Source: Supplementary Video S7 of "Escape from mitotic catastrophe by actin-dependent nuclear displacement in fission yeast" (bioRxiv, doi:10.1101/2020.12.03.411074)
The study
The authors ask how the nucleus is positioned in fission yeast (Schizosaccharomyces pombe) during mitosis and mitotic arrest. They film living temperature-sensitive mutants and test the parts played by microtubules, actin and myosin.

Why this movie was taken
It tests the role of myosin. The cell is a cut7-22 rng3-65 double mutant. cut7-22 affects the Kinesin-5 Cut7, whose loss gives monopolar spindles and mitotic arrest; rng3-65 is defective in myosin assembly and activation. Cells were grown at 27°C and kept at 36°C for 2 h before live imaging started. Green is Cut11-GFP, marking the nuclear envelope; Cut11 also localises to the mitotic spindle pole body. Magenta is mCherry-Atb2 (α2-tubulin), marking microtubules; overlap looks white. Actin and the cell outline are not labelled. There is one panel, with a printed clock running from 0 to 40 min. The frame interval is not stated for this movie, and no scale bar is seen in the first and last frames.

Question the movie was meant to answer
Where does the nucleus lie along the cell over time when a mitotically arrested cell is also defective in myosin assembly and activation?

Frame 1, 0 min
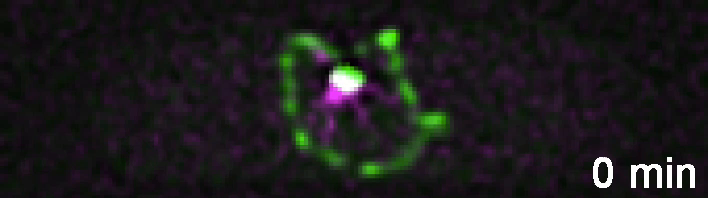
Fission yeast divides by closed mitosis: the nuclear envelope persists while spindle pole bodies set into it nucleate microtubules inside the nucleus. Normally Kinesin-5 Cut7 slides antiparallel microtubules apart, separating the two poles into a bipolar spindle. In interphase, cytoplasmic microtubules centre the nucleus by pushing against the cell tips, but this array is dismantled at mitotic entry, so whatever positions an arrested nucleus may depend on other forces. Actin and myosin are candidates. rng3-65 tests mainly myosin-II: in other work, Myo2 from this mutant was inactive at high temperature, while myosin-I Myo1 and myosin-V Myo52 still worked (PMC3828377).

After 2 h at 36°C, this cell already shows the Cut7 defect. Cut11 and tubulin overlap in one intense focus at one side of the nucleus, from which faint microtubules fan inward, as expected of a monopolar spindle whose poles have not separated; two poles lying too close to resolve would look the same. A separate short tubulin streak lies along the rim beside the focus, probably a microtubule running against the envelope. Cut11 still outlines a single, undivided nucleus, though its rim is angular, patchy and interrupted near the focus, perhaps partly because the envelope leaves the focal plane there. No long cytoplasmic microtubules are evident. The cell outline is unlabelled, but a faint cytoplasmic haze fades out at both cell ends and puts the nucleus close to the middle of the cell.

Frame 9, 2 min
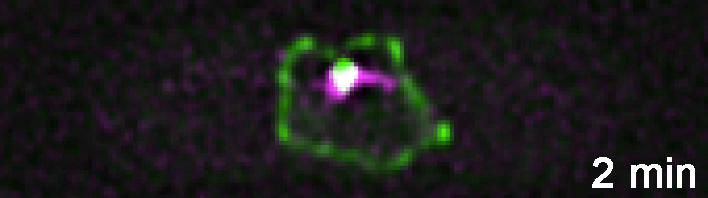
The arrested spindle remodels its microtubules over these 2 min but stays monopolar. Cut11 and tubulin still share one intense focus with no second pole emerging, while the faint fan of microtubules has given way mainly to one brighter bundle running from the pole almost to the nuclear envelope, roughly along the field's long axis. Microtubules elsewhere in the fan probably shrank as others grew or bundled; tilting of the spindle through the focal plane could contribute. A bundle of this kind could press on the envelope, but its tip raises no obvious bulge here, and the most prominent corner of the nucleus lies away from it.

The Cut11 rim now looks more continuous and dips inward at the pole, so the earlier gap there was more likely an optical or labelling effect than a lasting break. The nucleus changes contour but shows no clear net shift along the field, so its position is essentially unchanged so far.

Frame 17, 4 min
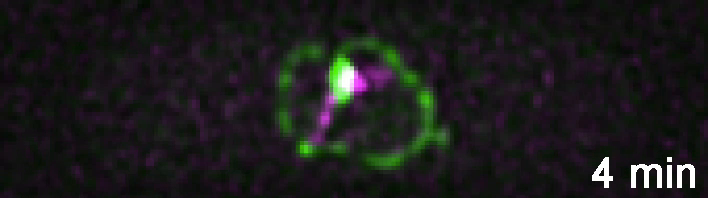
The monopolar spindle has turned its microtubules in a new direction. A thin bundle now runs from the pole across the nucleus to the opposite envelope, while the earlier bundle is fainter and less continuous. Dynamic instability could do this easily, since mitotic microtubules can grow across a nucleus within 2 min, although rotation of the pole or tilting into focus is also possible.

The new bundle ends beside a bright Cut11 spot at a corner of the envelope, so it may be pressing there. A separated second pole is another possibility, but less likely: the spot lacks an obvious tubulin focus, and a similar Cut11 spot stood at another corner earlier without any bundle. Cut11 at the main pole is now elongated, perhaps from unresolved poles or folded envelope.

Much of the nucleus has rounded up, and the former corner has dimmed to a small projection. The rim again has gaps, which need not be breaks. The nucleus as a whole has not clearly moved along the field.

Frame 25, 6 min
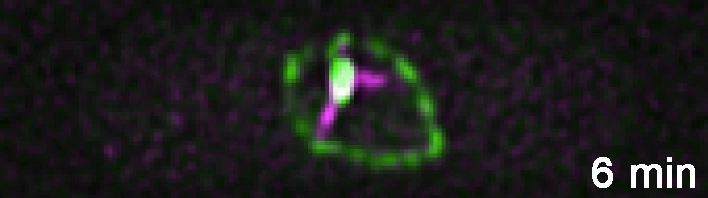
The arrested spindle holds its microtubule layout this time. The bundle crossing the nucleus persists, now brighter near the pole and faint before the opposite envelope, while the bundle along the field's long axis is more distinct but short. Both still radiate from one Cut11/tubulin focus. The Cut11 spot beyond the crossing bundle has flattened into the rim without gaining a tubulin focus, which further weakens the second-pole idea.

The pole lies inward of the rim, joined to it by a short Cut11 strand. The envelope is probably folded inward there, although a pole seen on the nucleus's upper or lower surface could look similar.

The nucleus has become angular again: the small projection has given way to a broad, Cut11-bright corner. No visible bundle reaches it, so microtubule pushing is not an obvious cause; out-of-focus microtubules, slack membrane or outside forces remain possible. These shape changes bring no clear net movement along the field.

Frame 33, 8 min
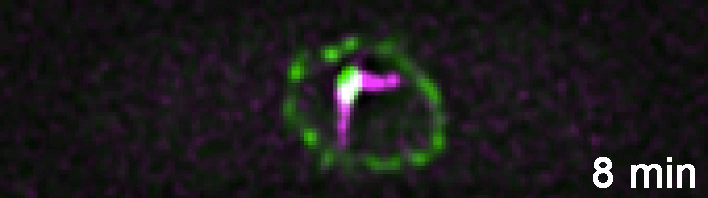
The monopolar spindle strengthens one arm: the bundle along the field's long axis has lengthened and brightened, probably by growth or bundling of microtubules, though a tilt into focus would look similar. It still stops short of the envelope. The crossing bundle has swung to run more directly across the nucleus and now ends near a gap in the opposite rim, without an obvious outward bulge. Both still radiate from one Cut11/tubulin focus, so the poles have not visibly separated.

Cut11 at the pole is more compact, and the strand that joined it to the rim is gone. A mitotic pole body normally stays set in the envelope, so this pole more likely lies on the nucleus's upper or lower surface, or in a fold connected out of plane; the inward fold I favoured at 6 min is now less certain.

The nucleus has rounded again and its broad corner has softened, fitting a slack, deformable envelope. Its two ends along the field have barely moved, so there is still no clear net displacement.

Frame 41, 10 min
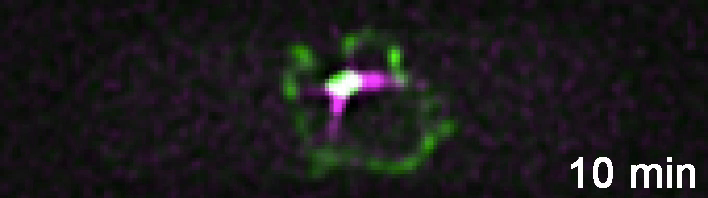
The nuclear envelope crumples while the spindle stays monopolar. On the pole's side, the smooth Cut11 rim has become a small lobe flanked by a notch and a steep inward fold, and opposite it a sharp corner now juts out along the field. The fold meets the tip of the long-axis bundle, yet that bundle has barely lengthened: the envelope came in to the microtubules, which argues against outward pushing here. Slack membrane, possibly squeezed by neighbouring organelles or tethered to microtubules, could fold this way; nuclear rolling or refocusing could mimic part of it.

The Cut11/tubulin focus has turned from the crossing bundle towards the long-axis bundle, and the crossing bundle has faded and shortened, probably by depolymerisation or tilt. A faint tubulin streak now extends from the pole the opposite way. No second pole separates.

The new corner extends the nucleus slightly at one end, but its other end and the pole have hardly moved, so this is deformation without clear displacement, despite the rng3 defect.

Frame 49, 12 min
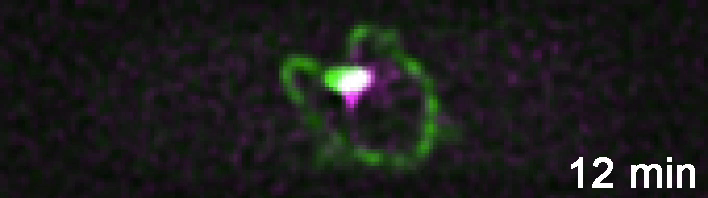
The arrested spindle loses most of its visible microtubule arms while its pole stays single. The long-axis bundle has given way to faint, diffuse tubulin and the crossing bundle is a short stub, probably through depolymerisation, though the haze suggests that some microtubules may simply have tilted out of focus.

The nuclear envelope relaxes at the same time. The steep fold at the long-axis bundle's tip has opened into a smooth Cut11 curve, and the sharp corner has retracted, leaving a faint wisp outside the rim. Loss of a microtubule tether could release the fold, but the corner had no visible bundle, so slack membrane changing shape remains as plausible.

The pole now sits at the base of a cleft between two lobes, with Cut11 extending beyond tubulin towards one lobe's rim. This revives the inward-fold interpretation that I downgraded at 8 min.

One end of the nucleus draws in as the corner disappears, but the other end and the pole barely move: again a shape change, not displacement.

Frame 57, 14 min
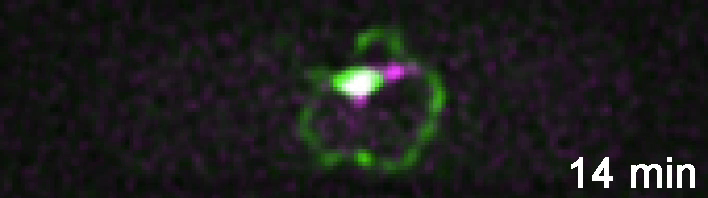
The monopolar spindle regrows an arm while the nucleus loses one of its lobes. A short tubulin bundle now runs from the pole to the envelope at the base of the remaining lobe, roughly where the long-axis bundle lay before, while the crossing stub has shrunk to a faint haze. This fits microtubules turning over at an active pole, though tilt into focus could contribute. Cut11 and tubulin still share one focus.

The lobe beside the pole has collapsed into a rounder contour, leaving only a faint Cut11 wisp, so the cleft has opened on that side. The other lobe persists as a small bleb that no visible bundle pushes out. A shallow notch with a Cut11 spot has formed opposite the pole, probably another fold in slack membrane.

For the first time, both ends of the nucleus and the pole shift the same way along the field. The shift is only a small fraction of a nuclear width, and much of the trailing end's movement is lobe retraction, so it could be slight drift of nucleus or cell rather than sustained displacement.

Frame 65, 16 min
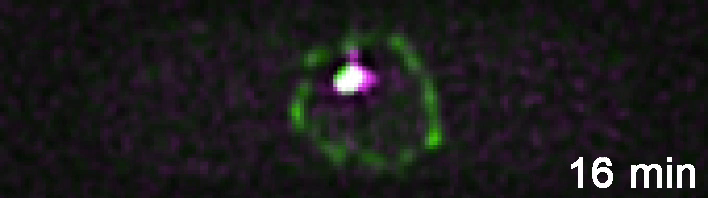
The arrested nucleus smooths out around an almost stationary pole. The small bleb and the cleft beside it have merged into one broad, rounded Cut11 contour reaching about as far out as the bleb did, and the notch opposite has largely flattened. Slack envelope unfolding could do this, although nuclear rolling or refocusing could also swap one outline for another. The pole lies inside the contour, but a short tubulin spike now bridges it to the nearby rim, ending on a Cut11 patch there. This could be a microtubule touching the envelope, or one running up a fold that still joins pole and rim; no continuous Cut11 strand decides between them.

The spindle stays monopolar, with one compact Cut11/tubulin focus, and its long-axis bundle has shortened to a stub, consistent with continued microtubule turnover. The dark halo around the pole suggests image processing that could hide faint microtubules.

Both ends of the nucleus and the pole shift slightly back along the field, undoing much of the 14 min shift. That fits small fluctuation or drift better than sustained displacement.

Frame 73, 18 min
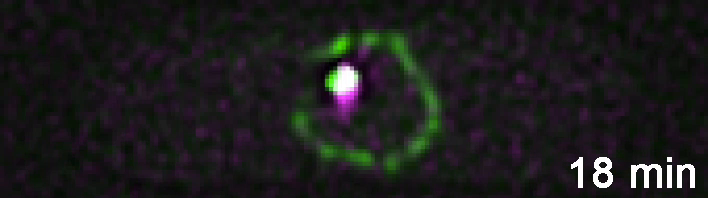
The monopolar spindle redirects its microtubules again without separating its poles. The long-axis stub and the spike towards the nearby rim have largely gone, and one short, tapering tubulin arm now points across the nucleus, ending well short of the opposite envelope. Microtubule turnover or rotation of the pole could do this. With no visible bundle reaching the far rim, microtubules are unlikely to be pushing there now.

Cut11 protrudes from the focus towards the near end of the nucleus, roughly at right angles to the new arm. The arm therefore leaves the pole sideways rather than straight inward, as it could if microtubules fan out from one pole body and only some are in focus; a slight channel offset could exaggerate the Cut11 bulge. The rim beside the pole now has a wide gap, its upper edge flaring outward. This revives an infolded envelope around the pole, though defocus or patchy labelling remains possible, and without a nucleoplasmic marker rupture cannot be tested.

The far-side corner has softened into a gentler bend, but both ends of the nucleus stay almost in place and the pole shifts only slightly, so there is still no sustained displacement.

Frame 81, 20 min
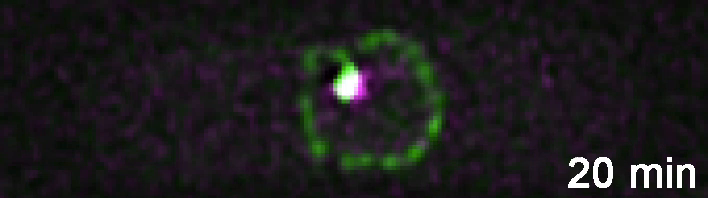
The nuclear envelope rounds up and shows its connection to the monopolar spindle's pole. A continuous Cut11 rim now spans most of the wide gap seen at 18 min, so that gap was more likely defocus, folding or patchy labelling than a lasting rupture. From a small lobe beside the pole, a Cut11 strand curves inward to the Cut11/tubulin focus, and the rim resumes across a narrow cleft. This supports a pole body set in an infolded envelope, over one lying free of the rim on the upper or lower surface.

The spindle has lost its arm across the nucleus, leaving a short tubulin bulge pointing into the nucleus along the field's axis, through microtubule turnover or pole rotation. The far side rounds up without any visible bundle reaching it, so slack membrane relaxing is a likelier cause than microtubule pushing.

Both nuclear ends and the pole edge the same way, but only slightly, and part of this is reshaping. Halfway through the movie, no sustained displacement is evident.

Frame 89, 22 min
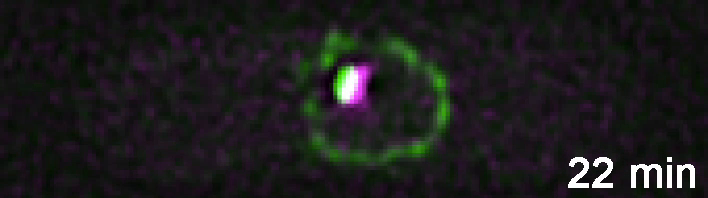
The monopolar spindle stays compact and draws out across its pole, while the envelope beside it changes shape again. Cut11 and tubulin now form two elongated, partly overlapping bands, with Cut11 facing the nearer end of the nucleus and tubulin facing the interior. This layered arrangement fits one or two unresolved pole bodies nucleating microtubules inward, though a channel offset could exaggerate it. No distinct second pole separates, and only faint tubulin haze remains beyond the focus, so long bundles are unlikely to be shaping the far rim now.

The small lobe has become an outward-flaring Cut11 patch, the neighbouring rim has flattened, and the gap between them has widened. The strand to the pole is no longer visible, so the infolding supported at 20 min may have unfolded or left the focal plane. Slack membrane remains a likely cause.

Both nuclear ends and the pole shift together along the field, but by only a few per cent of the nuclear width, which fits drift as well as active displacement.

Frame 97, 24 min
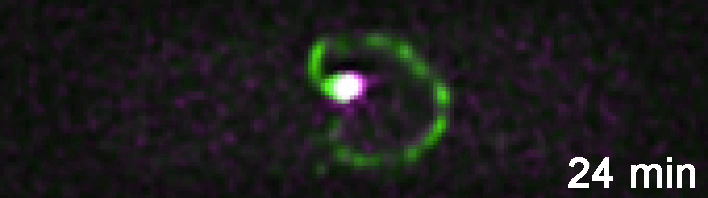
The nuclear envelope folds inward around the monopolar spindle's pole, showing their connection more clearly than at any earlier time. A bright Cut11 arc now curves from the rim straight into the Cut11/tubulin focus. On the pole's other side, the rim has left its former outline and its end turns inward, with faint Cut11 pointing towards the pole. The pole therefore probably sits at the base of an indentation open towards the nearer end of the nucleus, so the unfolding I suggested at 22 min was more likely loss of focus. The remaining gap could be membrane out of plane; rupture cannot be tested here.

The two elongated bands have condensed into one compact focus, Cut11 still facing outward, probably through pole rotation rather than pole separation. Only faint tubulin rays fan into the nucleus, so strong microtubule pulling on the fold is not evident; slack membrane or outside pressure remains possible.

The far end of the nucleus stays put and the pole shifts only slightly towards the near end: local indentation, without net displacement.

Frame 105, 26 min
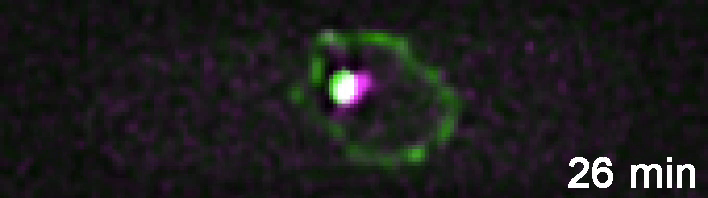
The arrested nucleus changes from a rounded to an angular shape, and its envelope no longer visibly folds into the pole. The Cut11 arc that ran into the focus at 24 min has gone. A patchy rim now passes outside the pole, with a separate Cut11 spot beyond it, perhaps a bit of membrane projecting from the envelope. The indentation may have opened or left the focal plane, but the partly restored rim again argues against a lasting rupture.

The spindle stays monopolar. Cut11 still faces the near end of the nucleus, while a short, stubby tubulin arm has thickened towards the interior, probably by microtubule growth or bundling. At the near-side corner, Cut11 overlaps weak tubulin, and a faint streak leads towards the pole; a microtubule may reach the envelope there, though this is close to background.

The far side draws out into a blunt corner that no visible bundle reaches, so slack membrane or outside forces remain likelier than pushing. The pole and near rim barely move: the nucleus stretches slightly without clear displacement.

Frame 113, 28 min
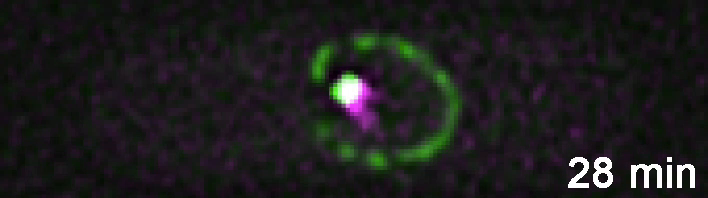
The arrested nucleus rounds up again while its monopolar spindle redirects its microtubules. The blunt far-side corner and the near-side corner have both relaxed into a smooth, almost circular Cut11 contour. The weak tubulin signal at the near-side corner and the faint streak leading to it disappear along with that corner, so a microtubule may have been holding it out, though both signals were close to background. The far side had no visible bundle to lose, so slack membrane relaxing, or nuclear rolling, still explains it better.

The stubby tubulin arm has given way to a longer, tapering one angled across the nuclear interior and ending well short of the envelope, through microtubule turnover or pole rotation. Cut11 at the single focus still protrudes outward, facing a reopened gap in the rim. This fits a pole in an infolded envelope, but no connecting strand is visible and the whole rim is patchier.

The last 2 min bring little movement, but small steps have added up. Since 0 min the near end has drawn in by about a fifth of a nuclear width and the far end has moved out by about an eighth, so the outline's centre lies about a fifth of a nuclear width further along the cell. The pole has hardly followed. A modest creep of the nucleus, or a roll around its pole, is therefore possible.

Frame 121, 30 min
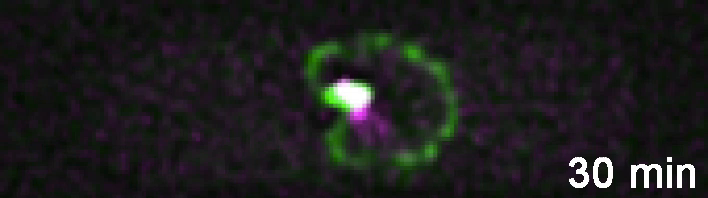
The nuclear envelope folds inward again around the monopolar spindle's pole. On one side of the pole, the rim has drawn in and a Cut11 strand now curves up to the Cut11/tubulin focus. On the other, a rounded lobe curls towards it, leaving the pole in a cleft open to the near end of the nucleus. The connecting strand missing at 28 min supports a pole body set in an infolded envelope, although refocusing could have brought it into view.

The focus has lengthened along the field's axis, with Cut11 protruding outward and the overlap reaching further into the nucleus. Pole rotation or two unresolved pole bodies could explain this; no distinct second pole appears. The tapering tubulin arm has given way to a short stub with faint, splayed rays, none clearly reaching the envelope, so strong microtubule pulling on the fold is not evident.

The far end stays put and the pole moves only slightly inward: local indentation, not nuclear displacement.

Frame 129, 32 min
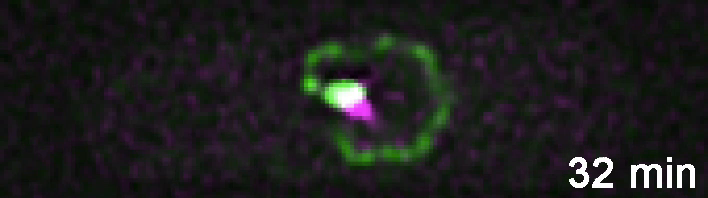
The monopolar spindle gathers its microtubules into one arm while the envelope's visible link to the pole switches sides. The faint splayed rays have been replaced by a short, bright tubulin wedge that tapers into the nucleus and ends well short of the rim, probably through bundling or turnover, though a tilt into focus would look similar. Cut11 and tubulin still share one focus, so the poles have not visibly separated.

The Cut11 strand that curved up to the pole has gone, leaving a gap there. On the other side, the lobe's rim now extends down to a bright Cut11 spot almost touching the focus. This still fits a pole set in an infolded envelope, with different parts of the fold in focus at different times; nuclear rolling could contribute.

The far side turns from round to angular and draws in slightly, with no visible bundle reaching it, so slack membrane remains likelier than microtubule force. The near end and the pole barely move, so the nucleus again deforms without clear displacement.

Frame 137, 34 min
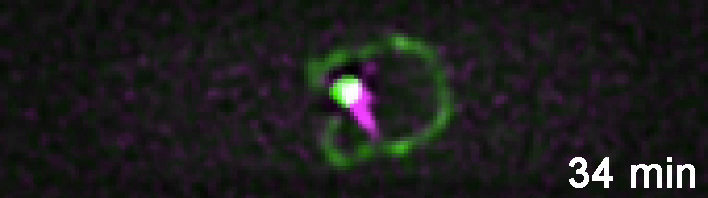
The monopolar spindle extends its main microtubule arm while the envelope beside it folds into a new lobe. The short wedge has become a longer, steeper tubulin bundle that almost reaches the side rim, probably by microtubule growth with some pivoting at the pole, though tilt into focus could add to it. The Cut11/tubulin focus is rounder and more compact, with Cut11 still facing outward and no second pole visible.

Near the bundle's tip, the formerly flat rim has moved inward, and next to it a rounded lobe now bulges towards the near end of the nucleus. An inward shift argues against microtubules pushing there; a microtubule tether or slack membrane folding by itself would fit better. The Cut11 spot that almost touched the pole is gone, but the pole still lies in a cleft between two curled rims, as expected of an infolded envelope.

The far side rounds up again without a bundle reaching it. The far end and the pole hardly move, so the nucleus still deforms in place.

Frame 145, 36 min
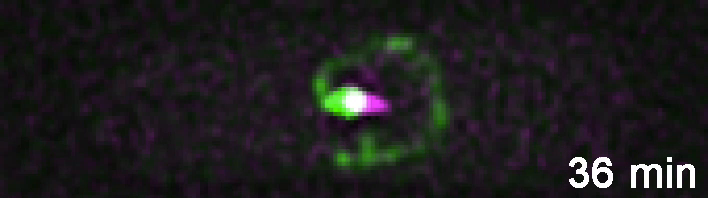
The monopolar spindle shortens its main microtubule arm and turns it into line with the field's long axis, while its pole visibly joins the nuclear envelope again. The bundle that almost reached the side rim has become a short tubulin wedge pointing into the nuclear interior, through depolymerisation and pivoting of the pole, though tilt could shorten it too. Cut11 now stretches outward from the focus and meets a rim that curls in from one side. Cut11 outside and tubulin inside again fit a pole set in the envelope; unresolved pole bodies could add to the elongation, but no second pole separates.

The lobe beside the pole has lost its inner wall, leaving a gap. A short Cut11 spur points inward near the bundle's former tip; since no visible bundle holds it now, the tether I suggested at 34 min is not needed to maintain a fold there. The dimmer, patchier rim suggests that some of this is refocusing.

The pole shifts slightly inward while the two ends draw in marginally towards each other, so this interval brings no net movement. The outline's centre remains about a fifth of a nuclear width from where it began, mainly because the near end stays drawn in.

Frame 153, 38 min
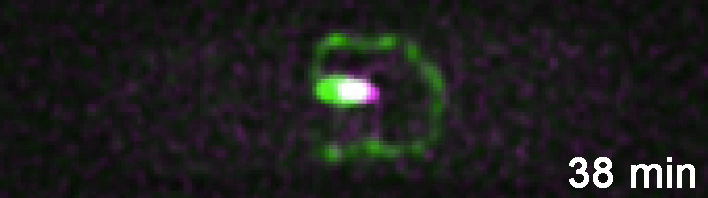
The arrested spindle shortens its tubulin wedge to a small tip, while its pole stays joined to the nuclear envelope. Microtubules probably depolymerised or tilted. Cut11 and tubulin now overlap over a longer stretch, which could reflect two unresolved pole bodies or a short bundle, but no second pole separates. A very faint tubulin streak runs from the tip towards the side rim, meeting it near a shallow inward notch where the Cut11 spur stood at 36 min. A thin microtubule tether there is possible again, though the streak is close to background.

On the pole's other side, the sloping rim has bulged out into a squarish shoulder that drops to the outward-facing Cut11. No visible bundle pushes it out, so slack membrane unfolding or refocusing is likelier. The gap on the notched side remains.

The pole shifts mainly across the field's long axis. The far end stays in place while the near end bulges slightly outward with the shoulder, so the outline's centre begins to return towards where it started: reshaping rather than transport along the cell.

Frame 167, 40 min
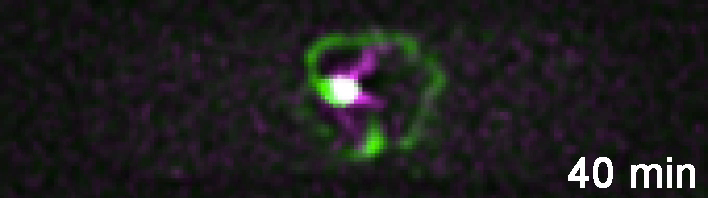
The monopolar spindle opens its microtubules into a splayed fan while its pole stays single. The elongated focus has become compact, and three tubulin arms leave it: a strong one reaching the rim on the shoulder's side, a short one into the nuclear interior, and a faint one towards the opposite rim. Rapid microtubule growth could do this, though pole rotation or tilt into focus may contribute.

The faint arm ends close to a bright Cut11 fold projecting inward, where the streak and notch appeared at 38 min. This strengthens the case for a microtubule tether, without proving it. The strong arm raises no clear bulge. The squarish shoulder has rounded into a lobe joined to the outward-facing Cut11, again fitting a pole set in the envelope.

The pole and near end shift slightly outward while the far end stays put, about where it was at 0 min. The outline's centre has come back to within about an eighth of a nuclear width of its start. The faint cytoplasmic haze still places the nucleus close to the cell's middle, deformed but not carried towards a tip. If nuclei in comparable arrested cells with working Rng3 move away, this would implicate myosin-II; one cell cannot show it.

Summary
Fission yeast keeps its nuclear envelope through mitosis, and spindle poles set in that envelope nucleate microtubules inside the nucleus. Kinesin-5 Cut7 normally pushes the two poles apart. In this cut7-22 rng3-65 cell, Cut11 and tubulin share one focus from 0 to 40 min, so the spindle stays monopolar; two unresolved poles remain possible.

The microtubule arms keep turning over: two strong bundles at 8–10 min, few at 20–24 min, a long arm at 34 min, only a small tip at 38 min and a splayed fan at 40 min. Tilt through focus may add to these changes.

The envelope repeatedly crumples and relaxes. It is angular at 0 min, folded at 10 min and nearly round at 20 and 28 min, and folds beside the pole at 24, 30 and 34 min. Many corners form without a visible bundle, so slack membrane or outside forces probably contribute. The nucleus deforms and its near end draws in, but it is not carried towards a cell tip.

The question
The nucleus stays near the middle of the cell. Although the outline is unlabelled, faint cytoplasmic haze shows both cell tips, and neither drifts. The outline's centre creeps along the cell by about a fifth of a nuclear width by 28–36 min, roughly 6% of cell length, then falls back to about an eighth by 40 min. It passes from about 2% of cell length on one side of the cell's middle to at most about 5% on the other. The near end draws in, the far end moves out by about an eighth of a nuclear width and returns, and the pole hardly follows, so reshaping or rolling can explain much of it.

In the study's companion cut7-22 movie (S2), the nucleus instead moves mostly one way, by about 8% of cell length over 43 min, and ends on one side of the contractile ring.

The movie answers partly. It shows no sustained, one-way displacement in a cell with dynamic microtubules; movement before imaging is unknown. This fits a need for myosin-II, since Rng3 loss spares the myosin-I and myosin-V tested elsewhere (PMC3828377). But the study reports displacement in only 30 of 57 cut7 cells, so one still nucleus could occur with working Rng3. Counts of many cells are needed.

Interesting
1. The pole changes orientation. Cut11 faces the side rim at 0–2 min, swings back and forth, and faces roughly the near end of the nucleus from about 22 min, while the focus stays almost in place. The nucleus or its pole may have rotated by about a quarter turn or somewhat more. Confidence is moderate; 3D imaging with a second nuclear landmark, such as the nucleolus, would test it.

2. The envelope often forms a cleft at the pole, with Cut11 outside and tubulin inside (20, 24, 30 min). The pole may be held inward by microtubules or chromosomes, or pressed from outside. Confidence is moderate for infolding and low for its cause. Electron tomography, microtubule depolymerisation and laser cutting of the arms would help.

3. Some inward folds meet microtubule tips (10 and 40 min), suggesting that microtubules may tether or pull the envelope as well as push it. Confidence is low, because other folds and corners lack bundles. Fast 3D imaging could test whether folds relax when microtubules are cut, with a nucleoplasmic marker to check that the envelope stays sealed.

